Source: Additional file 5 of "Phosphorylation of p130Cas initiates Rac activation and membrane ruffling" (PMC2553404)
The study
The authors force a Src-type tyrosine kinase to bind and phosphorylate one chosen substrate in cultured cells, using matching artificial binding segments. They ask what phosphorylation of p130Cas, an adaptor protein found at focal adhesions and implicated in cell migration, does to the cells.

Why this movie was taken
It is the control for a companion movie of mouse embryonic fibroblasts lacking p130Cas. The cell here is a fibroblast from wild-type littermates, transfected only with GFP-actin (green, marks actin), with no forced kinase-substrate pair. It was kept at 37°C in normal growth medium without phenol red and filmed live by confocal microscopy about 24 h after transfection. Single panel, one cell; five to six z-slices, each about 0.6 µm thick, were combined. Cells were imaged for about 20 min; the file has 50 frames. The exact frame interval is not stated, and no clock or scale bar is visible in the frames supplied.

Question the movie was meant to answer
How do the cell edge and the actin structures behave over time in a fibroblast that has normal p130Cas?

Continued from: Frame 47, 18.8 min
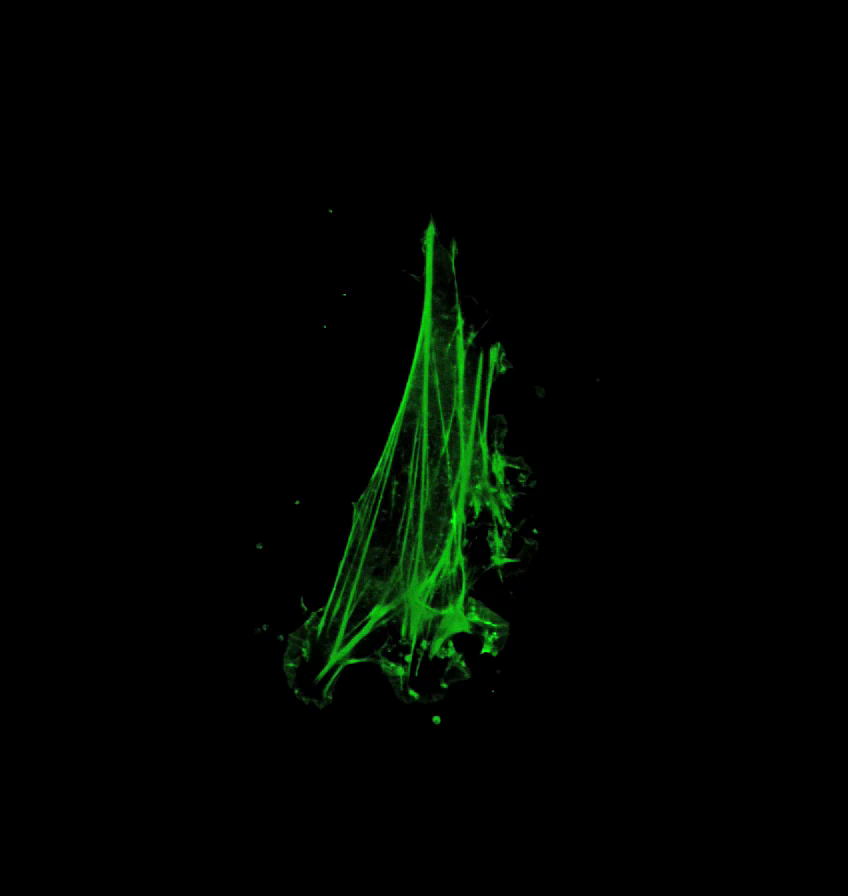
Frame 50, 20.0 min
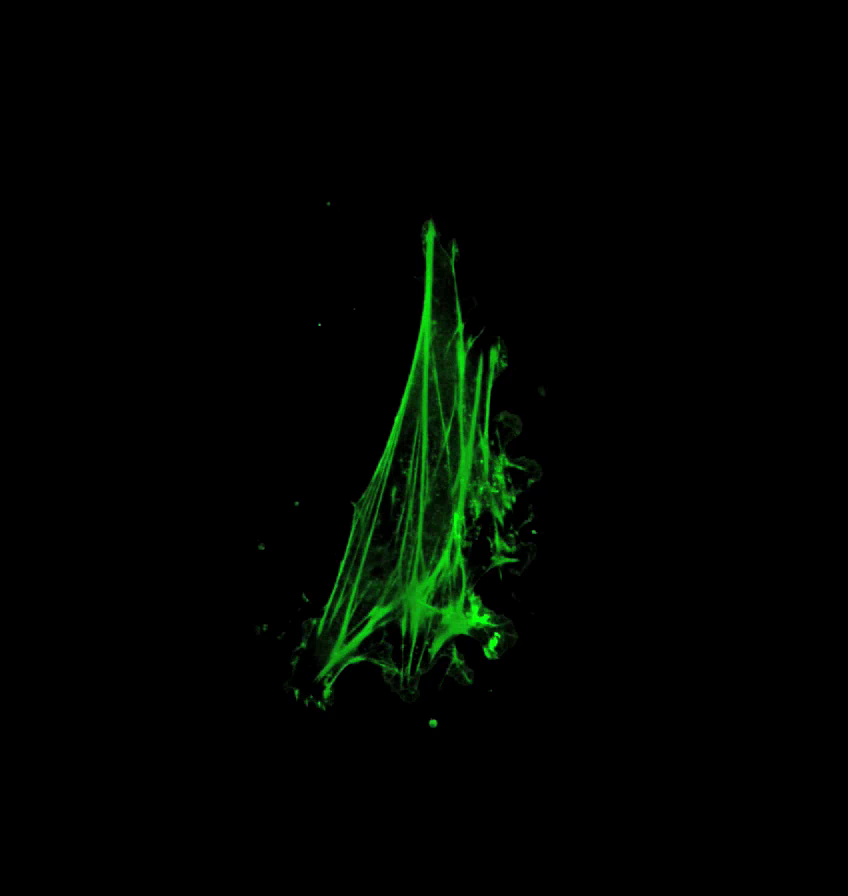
The fibroblast lets two of its three broad-end sheets break up while the third and the flank keep spreading, so protrusion has shifted again rather than committed to one direction. The outer-corner fan fades and its rim fragments by 20.0 min, leaving short, dense stubs along its outer edge, probably filaments bundled at small attachments. The central sheet splits into two lobes by 19.2 min and they draw farther apart. Fine, straight bundles stand out between the lobes as the ruffles clear, so they may have been there already.

The recoiled limb instead pushes a thin, rounded sheet outward while dense actin gathers behind its rim, probably as ruffles fold back; its dense part has regained about two-thirds of the reach it lost. Two sheets on the flank also widen into rounded lobes, which weakens the broad-end lean I noted at 18.8 min.

The main stress fibers still hold, and the strand beside the tapered process is now continuous along its length. Over 20 min, this cell with normal p130Cas renews its edge repeatedly around a lasting contractile framework and enlarges its actin-visible footprint by roughly 15%, without clear migration; the movie alone cannot show how much of that depends on p130Cas.

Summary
This wild-type fibroblast combines a long-lived contractile framework with an edge that is rebuilt within minutes. Several long stress fibers persist throughout, probably tensioned by myosin II and held at unlabelled adhesions. They do remodel: the side-edge bundles slip inward and converge into one smooth arc by 7.3 min, and a new strand extends one fiber beside the tapered process from about 9 min onward. Between anchors, short-lived sheets and ruffles, probably Arp2/3-driven, grow and withdraw out of step. Broad-end protrusions join at 2.0 min, then give way to concave arches by 7.3 min. The flank grows a fan by 13.1 min, which breaks up by 15.9 min. One broad-end limb recoils by about 9% of the cell's length between 9.8 and 12.7 min and carries a rounded sheet by 20.0 min.

The tapered tip draws in by about 5% of the cell's length relative to a neighbouring fiber end, mostly before 7.3 min, so the process shortens like a partly retracting tail. Some broad-end sheets reach farther by 20.0 min and the actin-visible footprint grows by roughly 15% after 2 min. This is net spreading with a slight lean toward the broad end; sustained whole-cell migration is not established.

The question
With normal p130Cas, the cell edge is active but uncommitted. It extends sheets and ruffles at many sites, and most withdraw, fold or fragment within minutes, while the main stress fibers last the full 20 min and reorganize slowly. Frames at 2.0 and 7.3 min show broad-end protrusion giving way to contraction; 15.9 and 20.0 min show flank and broad-end renewal; all four show the persistent fibers.

The movie answers the descriptive question clearly for this cell. In the companion movie, the p130Cas-null fibroblast is a broad cell with many short stress fibers, and its edge changes less: over 2-min steps it gains 3–5% and loses 2–4% of its footprint, against 8–9% and 6–7% here. It still extends one corner sheet. That fits a role for p130Cas in edge turnover, but it is one cell against one cell of different shape and size, so more cells and phosphorylation measurements are needed.

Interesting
1. *The two long sides behave differently.* One becomes smooth and bundled, apart from a small tuft at about 11–14 min, while the opposite flank repeatedly ruffles (7.3–20.0 min). This could reflect Rho-dominated and Rac-dominated sides. The asymmetry is clear; the cause is a guess. Rac and RhoA biosensors, or local photoactivation of Rac on the quiet side, would test it.

2. *Protrusion may help build a new fiber.* Beside the tapered process, a curved bundle appears inside a fading sheet at about 7 min, straightens, joins the neighbouring fiber's end by 10.2 min, reaches full length by 11.4 min and thickens to 20.0 min, after another sheet has advanced over it and drawn back. In spreading rat fibroblasts, adhesions on filopodia matured only where the nearby lamellipodium cycled forward and back (PMC4167701), so repeated sheets could likewise help to strengthen this strand's anchor. The sequence is clear; the mechanism is not. Imaging actin with paxillin and myosin II would test it.

3. *Broad-end folds form rings at 15.9 min.* They resemble circular dorsal ruffles, which in other cells can collapse to form macropinosomes (PMC5481797). Confidence is low because the slices are combined. Separate z-slices, a membrane marker and fluorescent dextran uptake would distinguish them from curled edges.

